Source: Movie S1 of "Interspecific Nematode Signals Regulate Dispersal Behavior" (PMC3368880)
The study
The authors study dispersal behaviour in nematodes and the small-molecule signals (ascarosides) that might regulate it. They use the free-living worm C. elegans, the insect-parasitic nematode Steinernema feltiae and plant-parasitic root-knot nematodes, and test extracts and synthetic compounds in behavioural assays on agar plates.

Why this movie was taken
It is the natural reference for the plate assays. It shows a dead host insect, a larva of the wax moth Galleria mellonella, that had been infected with S. feltiae, together with the infective juveniles (the non-feeding, stress-resistant stage, analogous to the C. elegans dauer larva). No extract or compound is stated to have been added. It is a single colour view without a described fluorescent marker; the brown body is the cadaver and the pale, thin, thread-like animals are the nematodes. There are no labels, clock or scale bar in the frames seen; frame interval, real duration and magnification are not stated. Which part of the cadaver is in view is not stated.

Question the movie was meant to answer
How do the infective juveniles behave on the host cadaver, and where, if anywhere, do they move?

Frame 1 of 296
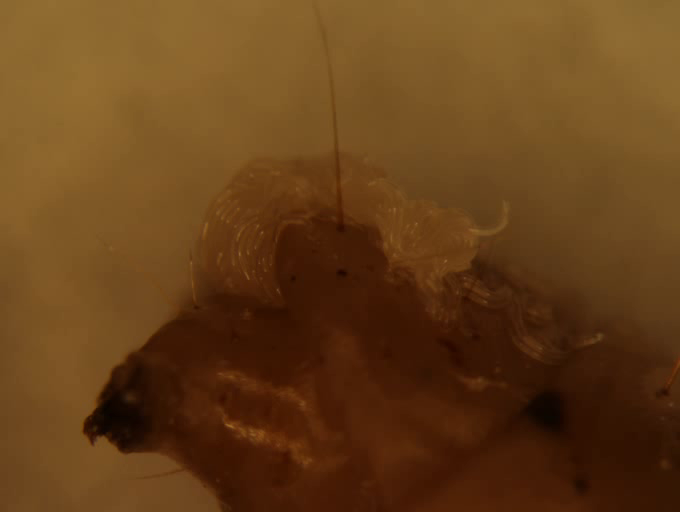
The infective juveniles of *Steinernema feltiae* have massed on the outside of their dead host, at the point in the life cycle where a used-up food source must be exchanged for a new one. From other work, juveniles carry *Xenorhabdus* bacteria into an insect; the bacteria help kill it and turn its tissues into food, and the worms breed inside. As food runs down and crowding rises, the young develop into non-feeding juveniles, which live on stored reserves and eventually leave to find another host. The study asks whether ascarosides, small molecules the worms release, help tell them to go; this untreated cadaver shows the natural behaviour behind that question.

Here many juveniles drape around a bristle-bearing bulge of the cadaver, lying side by side in curved, parallel ranks. A shared water film probably holds them together by surface tension and bends them into line, so the order need not mean social coordination. More juveniles trail in strands along the neighbouring cuticle, and one raises part of its body free of the cluster's edge. So juveniles are already outside the host tissue, but none is clearly off the cadaver, and a single frame cannot show whether they are travelling, waving or resting.

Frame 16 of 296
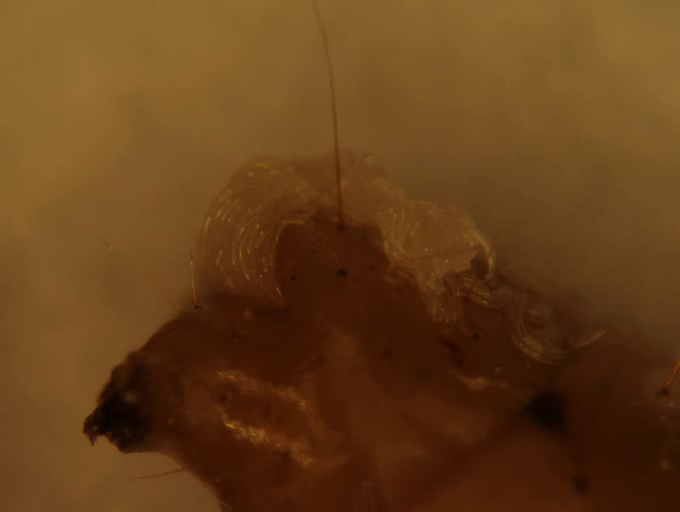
The juveniles are alive and active, but over this interval their movement is searching in place and not departure. The one raised at the cluster's edge swings its free end through a wide arc: it uncurls from its upward hook, reaches outward, then bends the opposite way until its tip points down at the cadaver. Its base stays within the mass throughout. Reversing the curve suggests active bending: body-wall muscles on one side shorten while the other side relaxes, working against the worm's pressurised body fluid. As it nears the wet surface, capillary pull may help draw it down.

Waving the free body probably lets it sample for a surface to move onto; *Steinernema* juveniles are known to raise and wave their bodies. Glints shift among the packed juveniles, suggesting small movements, but the ranks and the trailing strands largely keep their places. No juvenile visibly leaves the cadaver.

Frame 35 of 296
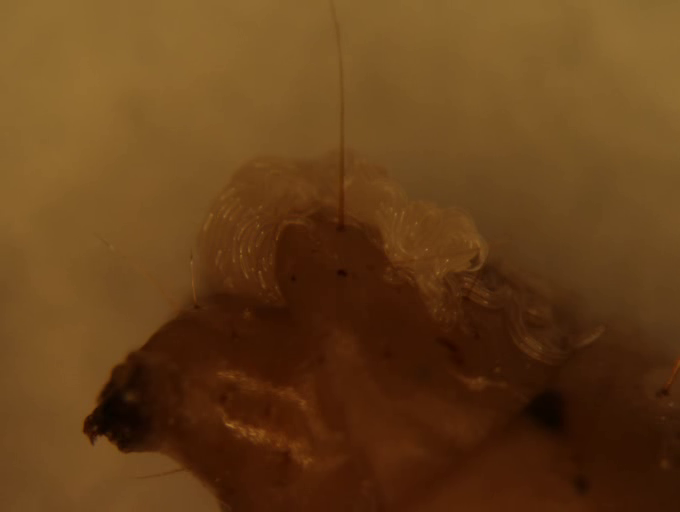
The juvenile at the cluster's edge is now being drawn back onto its companions, so its reach outward has ended without a crossing to new ground. From hanging clear with its tip toward the cadaver, it progressively tightens its curve inward until the free end lies against the underside of the mass, and the gap between them shrinks. Continued bending by its body-wall muscles probably starts this; once the wet surfaces come close, the water film can pull the worm in. That supports the earlier suggestion of capillary pull, though muscle and film cannot be separated here.

Near the bristle, another juvenile's projecting tip changes direction and then drops from clear view, so waving is not confined to one animal. The bristle itself slowly tilts about its fixed base, perhaps pushed by juveniles around it, although an air current could do the same. The curved ranks and trailing strands hold their places, and no juvenile visibly leaves the host.

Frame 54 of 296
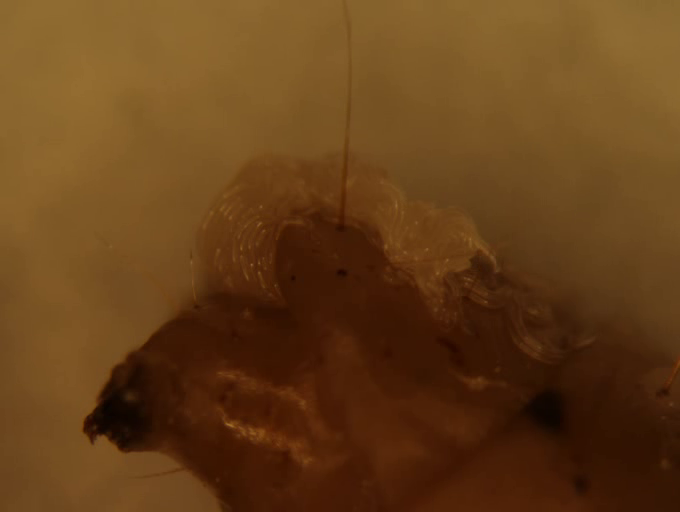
The edge juvenile's return to the mass was only temporary: it holds its bent loop for most of this interval, then opens it abruptly near the end. The loop's gap stays nearly constant until the free end comes away from the underside of the cluster and the body points outward and down, toward the cuticle beside the trailing strands. A long hold followed by quick release fits a water film pinning the tip while the bent, pressurised body stores elastic strain, until muscle effort or recoil breaks the contact. Some *Steinernema* species jump by releasing such a loop, but this animal's base stays in the mass and no launch is visible. Whether its tip touches the cuticle is unclear.

The free end of the farthest strand gradually lowers toward the cuticle, so reaching also occurs there, although the strand itself hardly advances. The bristle keeps tilting slowly, the curved ranks hold, and no juvenile visibly leaves the cadaver.

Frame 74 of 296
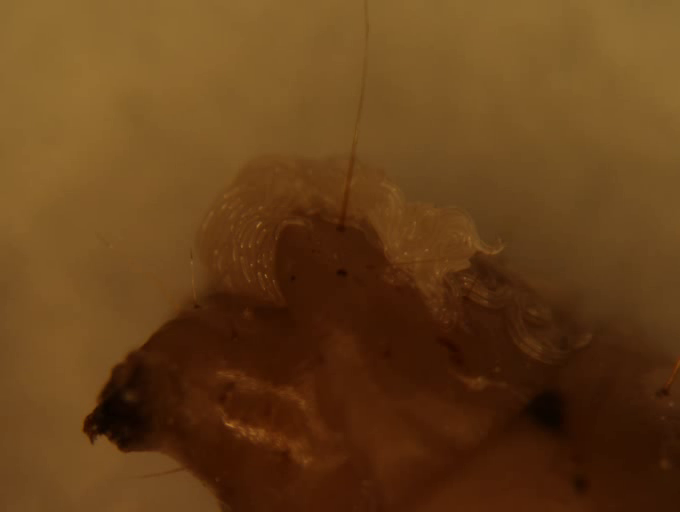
The edge juvenile has gone back to waving, so its reach toward the cuticle did not become a crossing: any contact its tip made there was brief. It swings up and outward early in the interval, holds a shallow upward curve for most of it, then tightens into a hook near the end, close to the posture in which we first saw it. Returning to that shape after bending the opposite way fits repeated, alternating contraction of its body-wall muscles better than passive capillary pull, which would draw it toward wet surfaces. The film may instead anchor its base, giving those muscles something to work against.

At the far end of the trailing strands, a free tip lifts, curls back and reopens, so the lowering seen before was also reversible. Both animals are probably testing for a new foothold, but neither gains ground. The bristle keeps leaning, the packed ranks hold, and no juvenile visibly leaves the cadaver.

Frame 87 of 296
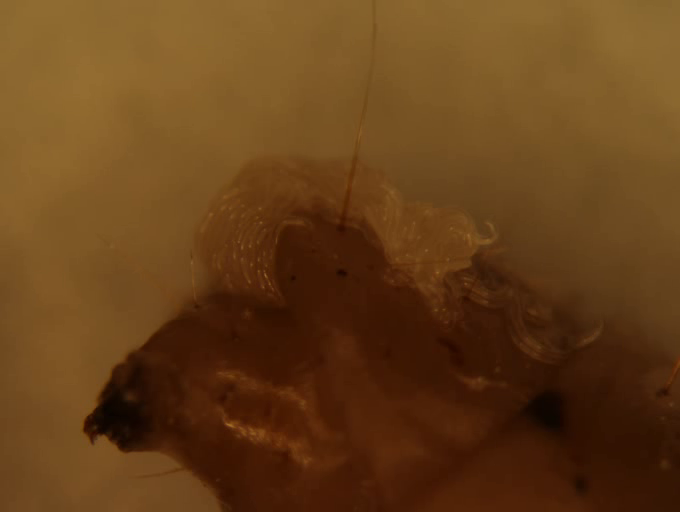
The juveniles on the outer edge keep lifting their free ends away from the wet surface, so they are still sampling the air without travelling. The edge juvenile slowly tightens its hook until the tip points up and curves back over its own base, with open air still between tip and mass. Rising clear of any visible film contact strengthens the case for sustained contraction along one side of its body. In *C. elegans* dauers, similar body waving (nictation) depends on IL2 sensory neurons in the head; whether *S. feltiae* uses the same circuit, or whether this free end is the head, cannot be told here.

The juvenile at the far end of the trailing strands reaches outward, wavers, then near the end raises a longer free length in a smooth upward curve. The strand behind it holds its place, so it probably uses its neighbours and their film as an anchor. The bristle leans slightly further, the packed ranks persist, and no juvenile visibly leaves the cadaver.

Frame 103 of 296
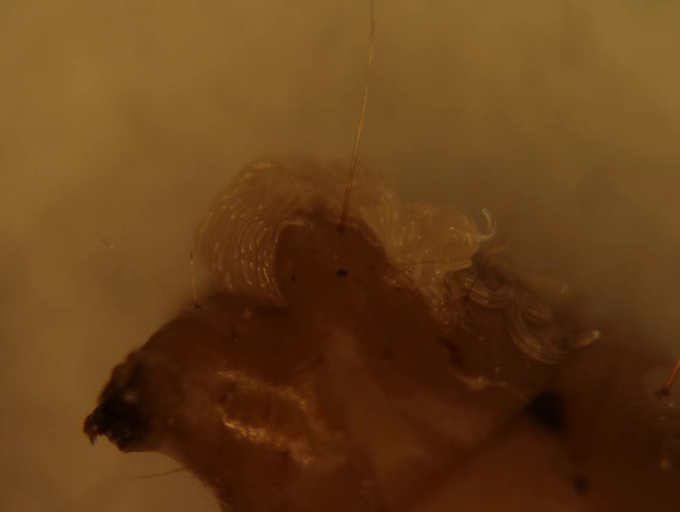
The two outer juveniles now do opposite things, which suggests that each waves on its own rhythm and not in response to a shared cue or an air current. The edge juvenile extends its hook, so that by the end its tip stands higher above its base while still curving back toward the mass. Its body-wall muscles are probably holding the bend as more of the free body lifts clear of the film.

The juvenile at the end of the trailing strands keeps its long upward curve at first, then lowers it fairly quickly and stays low, with a shorter length visible; it may have relaxed, been drawn back by the film or turned out of view. A small bright point also appears beyond the strands late on, possibly another raised tip.

Glints change among the packed ranks, hinting at small body movements, but the ranks hold their shape. The bristle barely moves now, and no juvenile visibly leaves the cadaver.

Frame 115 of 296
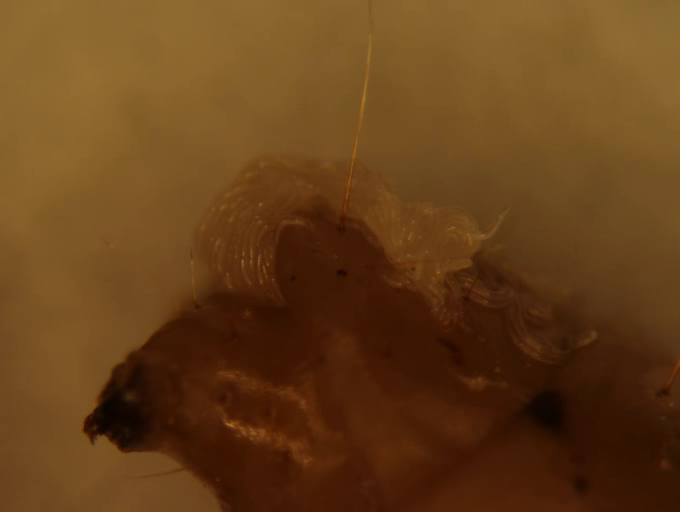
The edge juvenile has switched from curling over its own base to reaching away from the mass, the next phase of its waving. It holds the hook at first, then opens it steadily: the tip swings upright and then outward until the free body slants up and away from the cadaver, nearly straight. Because the tip was already clear in air, no film contact had to break. The gradual opening therefore looks more like shifting tension between body-wall muscles on opposite sides, perhaps helped by the springback of a pressurised body, than the abrupt release seen earlier. A short prong below its base keeps its place while the worm moves, so it is probably a bristle of the cadaver and not a second juvenile.

The juvenile ending the trailing strands stays low, with only a slight upward curl at its tip. The bright point beyond the strands has faded, so it is weak evidence for another raised worm. The packed ranks hold, and the reaching animal's base remains anchored: posture changes, but no juvenile visibly leaves the host.

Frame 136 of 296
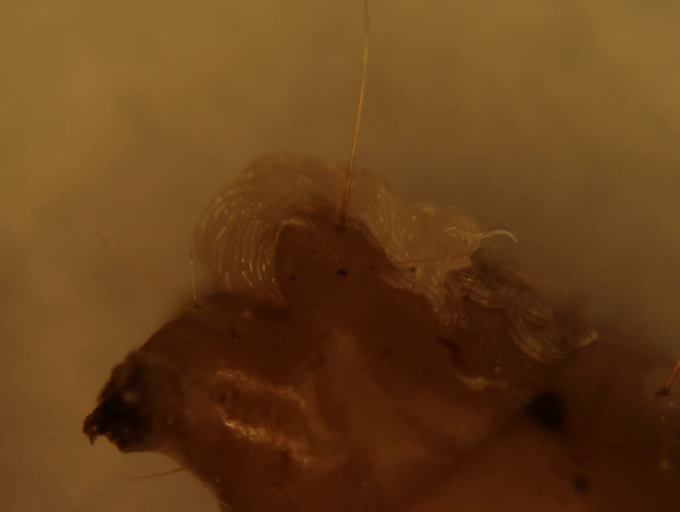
The edge juvenile has carried its wave over to the opposite side, passing from an upright reach to a downward-hooked arch. It holds its outward slant briefly, then the free end bends over first while the part near the base still curves upward, giving a shallow S. The arch deepens until the tip points down toward the cuticle, still in air. A bend that appears at the tip before the rest of the body follows suggests that body-wall muscles contract in sequence along the worm, as in nematode crawling, here with the base held. Capillary pull is unlikely to start it, since the tip touches no visible film.

The fixed prong below its base becomes fainter but does not move with the worm, which again fits a bristle.

The juvenile ending the trailing strands stays low and nearly still, so waving is intermittent and not shared across the group. The packed ranks hold, and no juvenile visibly leaves the host.

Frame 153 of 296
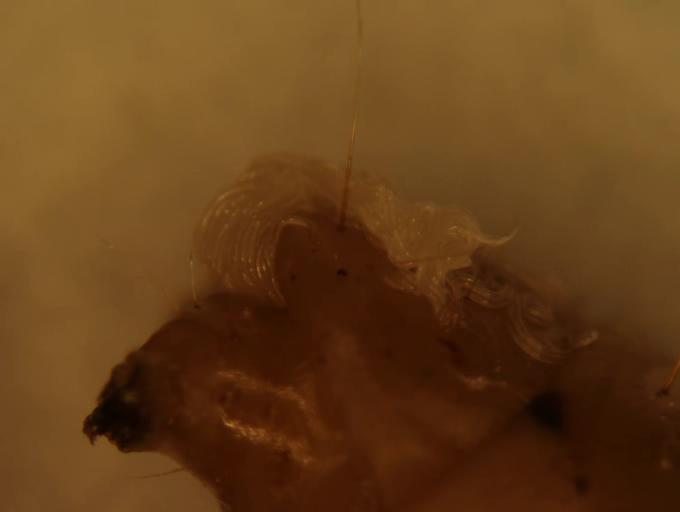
The edge juvenile reverses its wave without touching anything, so contact with a surface does not seem to be what triggers the change of direction. Its downward arch deepens slightly at first, then opens quickly: the free body straightens outward and swings past level until the tip points up. Most of this reversal is over by mid-interval; afterward the body holds a shallower upward curve, with the tip bending a little more. An internally generated rhythm, in which body-wall muscles on opposite sides take turns contracting, is the likeliest cause, with recoil of the pressurised body perhaps speeding the opening. An unseen cue from air or odour cannot be excluded.

Each sweep probably widens the space the worm samples while its base stays anchored, but it also spends reserves that a non-feeding juvenile cannot replace.

The bright point beyond the strands returns near its earlier place and fades again by the end, so another juvenile behind the plane of focus may be raising its tip in bouts. The juvenile ending the strands remains low and nearly still. The bristle, which had leaned toward the rounded lobe, swings partway back toward upright; the packed ranks keep their form, and no juvenile visibly leaves the cadaver.

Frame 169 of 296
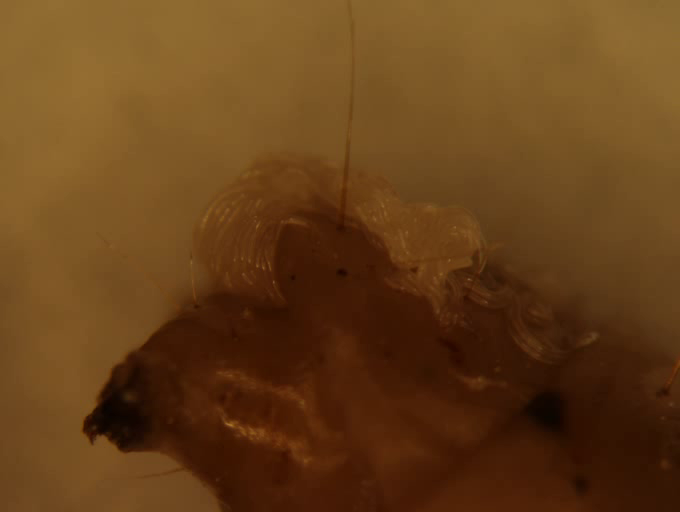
The edge juvenile has ended its outward reach by folding back against the mass, so another search cycle closes without a crossing. Its upward curve flattens early, the body passes through level by about a third of the interval, and then it bends steadily downward and inward until it lies curled beside the cluster's rim. Most of this swing occurs in open air, which points to its body-wall muscles switching the contracting side; the water film could help only near the end, and whether the tip touches the mass is unclear.

As it swings across and past the prong below its base, the prong keeps its place and direction. A worm held only by the film would probably have been dragged or shaken, so this is better read as a cadaver bristle, and the returning juvenile moves alone.

The long bristle continues to swing back toward upright. The juvenile ending the trailing strands stays low, the packed ranks hold, and no juvenile visibly leaves the cadaver.

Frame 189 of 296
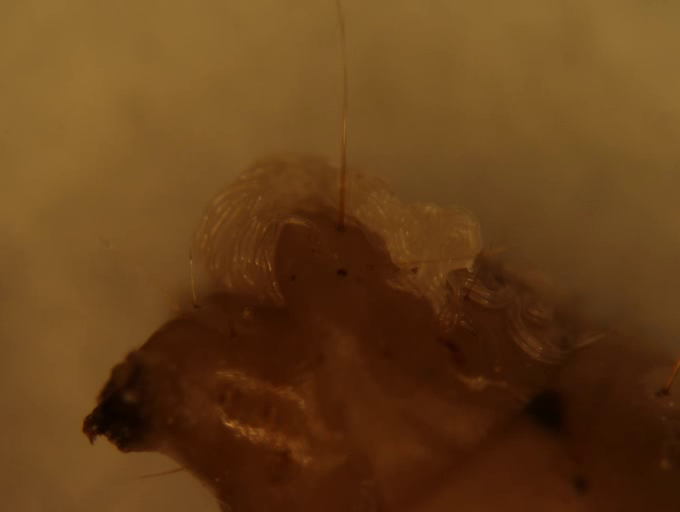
The edge juvenile has rejoined its companions, and this time the water film probably completes the return. Early in the interval, a narrow gap still separates its curled body from the cluster's rim; the gap then closes within a few frames. By mid-interval the worm can no longer be told from its neighbours, apart from a small point at the lower rim, and it stays there. Muscle bending brought it close, and surface tension can now hold it flat without further effort. The lobe's outer edge becomes smoother as the worm merges with it.

The bristle-like prong nearby keeps its place and direction throughout, and the long bristle comes back almost to upright.

As the edge worm goes quiet, the juvenile ending the trailing strands becomes active again: its upturned tip opens into a longer, straighter outward reach. The strand behind it does not advance, and no juvenile visibly leaves the cadaver.

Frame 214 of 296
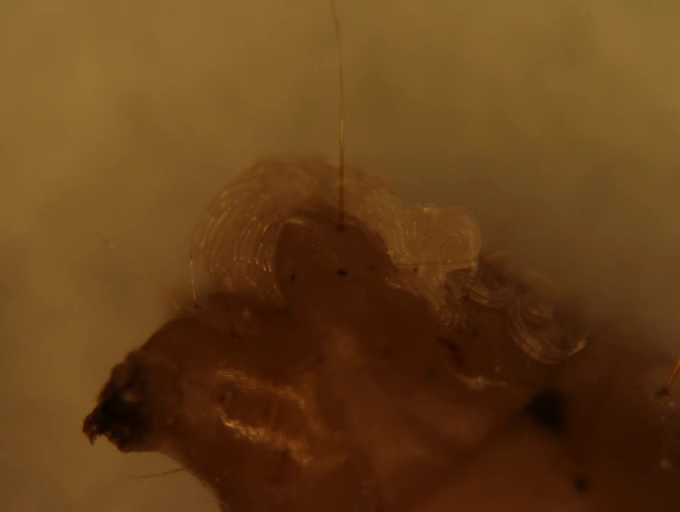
The juvenile ending the trailing strands has drawn back its reach, so its renewed activity also closes without a crossing. Its long, nearly straight free end thickens and turns upward early, then shortens in view to a small upturned stub, while the strand behind it stays anchored. Body-wall bending probably accounts for this, although sliding back along the strand, or turning toward or away from us, could also shorten it.

At the cluster's rim, the small point left after the edge juvenile rejoined is a live tip: it pokes outward around mid-interval, swings down again and is almost flush by the end. The film therefore restrains a worm there without immobilising it, though whether this is the same animal is uncertain.

Within the rounded lobe, nested curved lines form a loop that keeps its general place while glints along it shift. The juveniles there probably lie coiled side by side and bend slightly against one another under the shared film. No juvenile visibly leaves the cadaver.

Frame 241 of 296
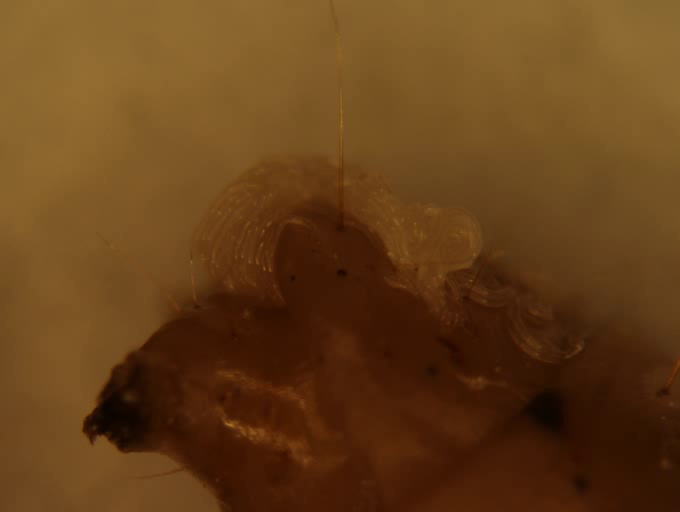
The juveniles have entered a quieter spell: no free body makes a sweeping wave over this interval, and the group stays gathered under its shared film. At the cluster's rim, the live tip that poked out earlier folds flush early on and does not visibly re-emerge, and the rounded lobe keeps a smooth, slightly rounder edge. Surface tension would produce that outline by drawing in anything that muscles are not pushing outward.

Inside the lobe, the nested loop of curved lines persists in place while glints along it move, so the coiled juveniles are probably bending slightly without exchanging positions on a large scale. The juvenile ending the trailing strands draws back a little further along its strand and curls its tip, which continues its withdrawal instead of starting a new reach.

Waving therefore looks intermittent, with pauses that may save the reserves of a non-feeding worm, though film restraint would look similar. The ranks around the bristle stay in place, and no juvenile visibly leaves the cadaver.

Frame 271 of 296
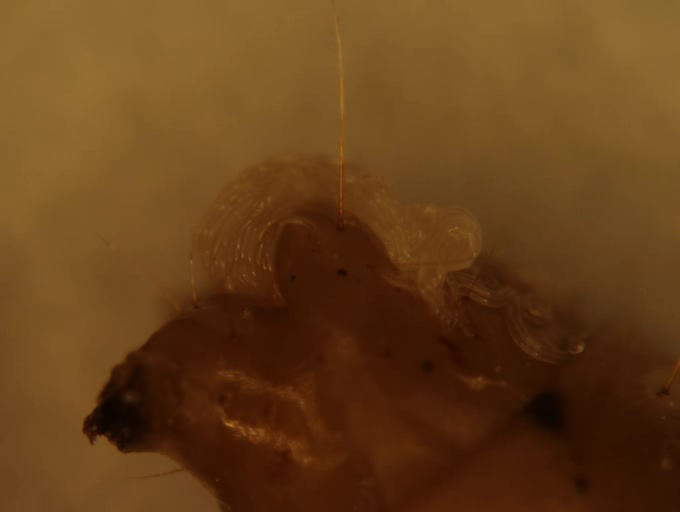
The quiet spell continues: the juveniles shift slightly beneath their shared film, but none raises a free body into a full wave. In the rounded lobe, one curved line near the outer rim brightens strongly by the end while the nested loop around it stays where it was. A small roll or bend of a single packed worm would catch the light this way, without any wider rearrangement, and surface tension keeps the lobe's outline almost unchanged. Glints also shift among the ranks around the bristle without those ranks dispersing.

The bristle leans slightly away from the lobe until a little past mid-interval, then swings back to about where it began, on its fixed base. This reversible motion fits changing pushes from the juveniles packed around it, although air movement remains possible.

The juvenile ending the trailing strands curls its short free tip a little further inward and then holds it. Activity within the group continues without visible departure from the cadaver.

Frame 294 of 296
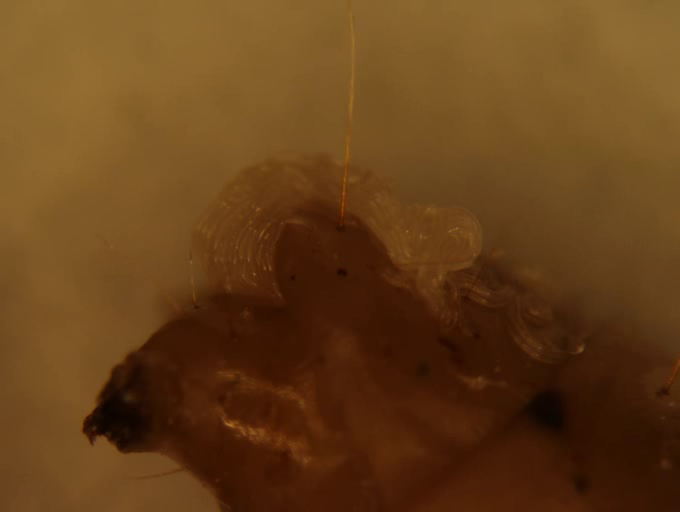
The juveniles end the movie still gathered on their host, shifting slightly against one another within the film and not setting out. The clearest motion is the bristle's: it swings through upright, pauses around mid-interval, then moves faster until it leans toward the rounded lobe. Its socket and the nearby cuticle pits stay put, and neither the fine hair beneath the cadaver nor the shorter bristles beyond the ranks visibly move. That favours pushes or shifting film tension from the juveniles around its base over a general air current, although a long bristle would also respond more readily to air.

Glints shift within the curved ranks, which fits small bending movements, while the loop in the lobe and both outlines are nearly unchanged. The juvenile ending the trailing strands still holds its hook, and no free body resumes waving.

Over the whole movie, then, the juveniles had emerged and searched intermittently from anchored positions, but none visibly left. Without a known duration, this cannot exclude later dispersal or identify an ascaroside cue.

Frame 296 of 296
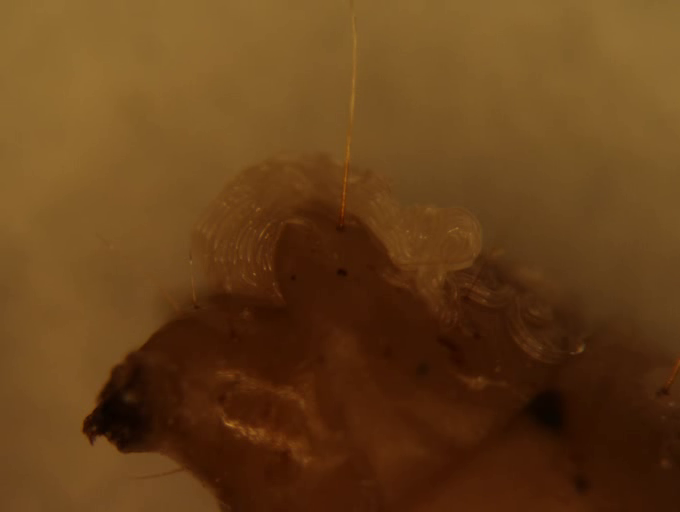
The juveniles hold their positions through these last two frames, so the movie closes in the quiet spell already described. The curved ranks, the looped lines in the rounded lobe and the small upturned hook of the juvenile ending the trailing strands are all unchanged, and no free body lifts into a wave. At most, the bristle leans very slightly further toward the lobe from its fixed socket. That would continue its recent slow swing, though a shift this small is weak evidence for worms pushing at its base.

So short a stillness does not mean the juveniles have become inactive: their earlier waving came in bouts with pauses, and the water film can also hold a worm in place while its muscles rest. The movie ends with the juveniles still gathered on the cadaver and none seen to leave it.

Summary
*Steinernema feltiae* infective juveniles do not feed, so once a cadaver is spent they must reach a new host on stored reserves. At frame 1 many are already outside the cadaver, packed in curved, parallel ranks around a bristle-bearing bulge, in a neighbouring lobe and in trailing strands. A water film probably holds them together, while body-wall muscles work against the pressurised body to bend free ends clear.

One juvenile at the lobe's edge waved from its anchored base, reaching outward (frames 1–16), folding back (by 35), releasing (about 54) and hooking upward (74–103). It then reached outward, arched over by 136 and swung up again by 153. It rejoined the mass by about 189, where the film probably held it. The juvenile ending the strands reached in separate bouts, the last at about 181–195, and had drawn back by 214. From then to 296 no free body made a full wave, while packed juveniles kept making small shifts. Real durations are unknown.

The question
The movie answers this partly. The juveniles are alive and outside host tissue, but their visible movement is local: a few wave free ends from anchored bases, and the rest shift within the mass. Frames 1, 74 and 136 show the edge juvenile in contrasting postures; by 214 and 296 it can no longer be told apart from the lobe. The ranks and strands occupy much the same places at the start and end, and no juvenile is seen to leave. Emergence itself is not shown, so their route out is inferred. Later dispersal, movement out of view and any role for ascarosides remain untested, because duration is unknown and no treatment is compared within this movie.

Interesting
1. The edge juvenile and the strand-end juvenile wave at different times. This could mean each follows its own internal rhythm, with pauses that save reserves. Confidence is moderate, from only two animals. Track many juveniles under steady airflow, then add host odour or carbon dioxide.

2. The lobe's outline changes from uneven (frame 1) to smooth and rounded (214, 296), mostly as the edge juvenile rejoins it, while nested curved lines inside persist. The film may gather worms faster than they escape, delaying departure or limiting drying. The shape change is clear; its cause is a guess. Vary humidity or film thickness, and count departures and survival.

3. The long bristle swings slowly about its fixed socket: from about 5° away from the lobe near frame 9 to about 11° toward it near 93, back past upright by 259, then about 4° toward the lobe at 296. Shorter bristles and a fine hair elsewhere do not visibly move. Juveniles at its base may push it, making it a gauge of collective force. Confidence is low, since air could move a long bristle more easily than a short one. Shield the cadaver from air, and compare bristles with and without worms.

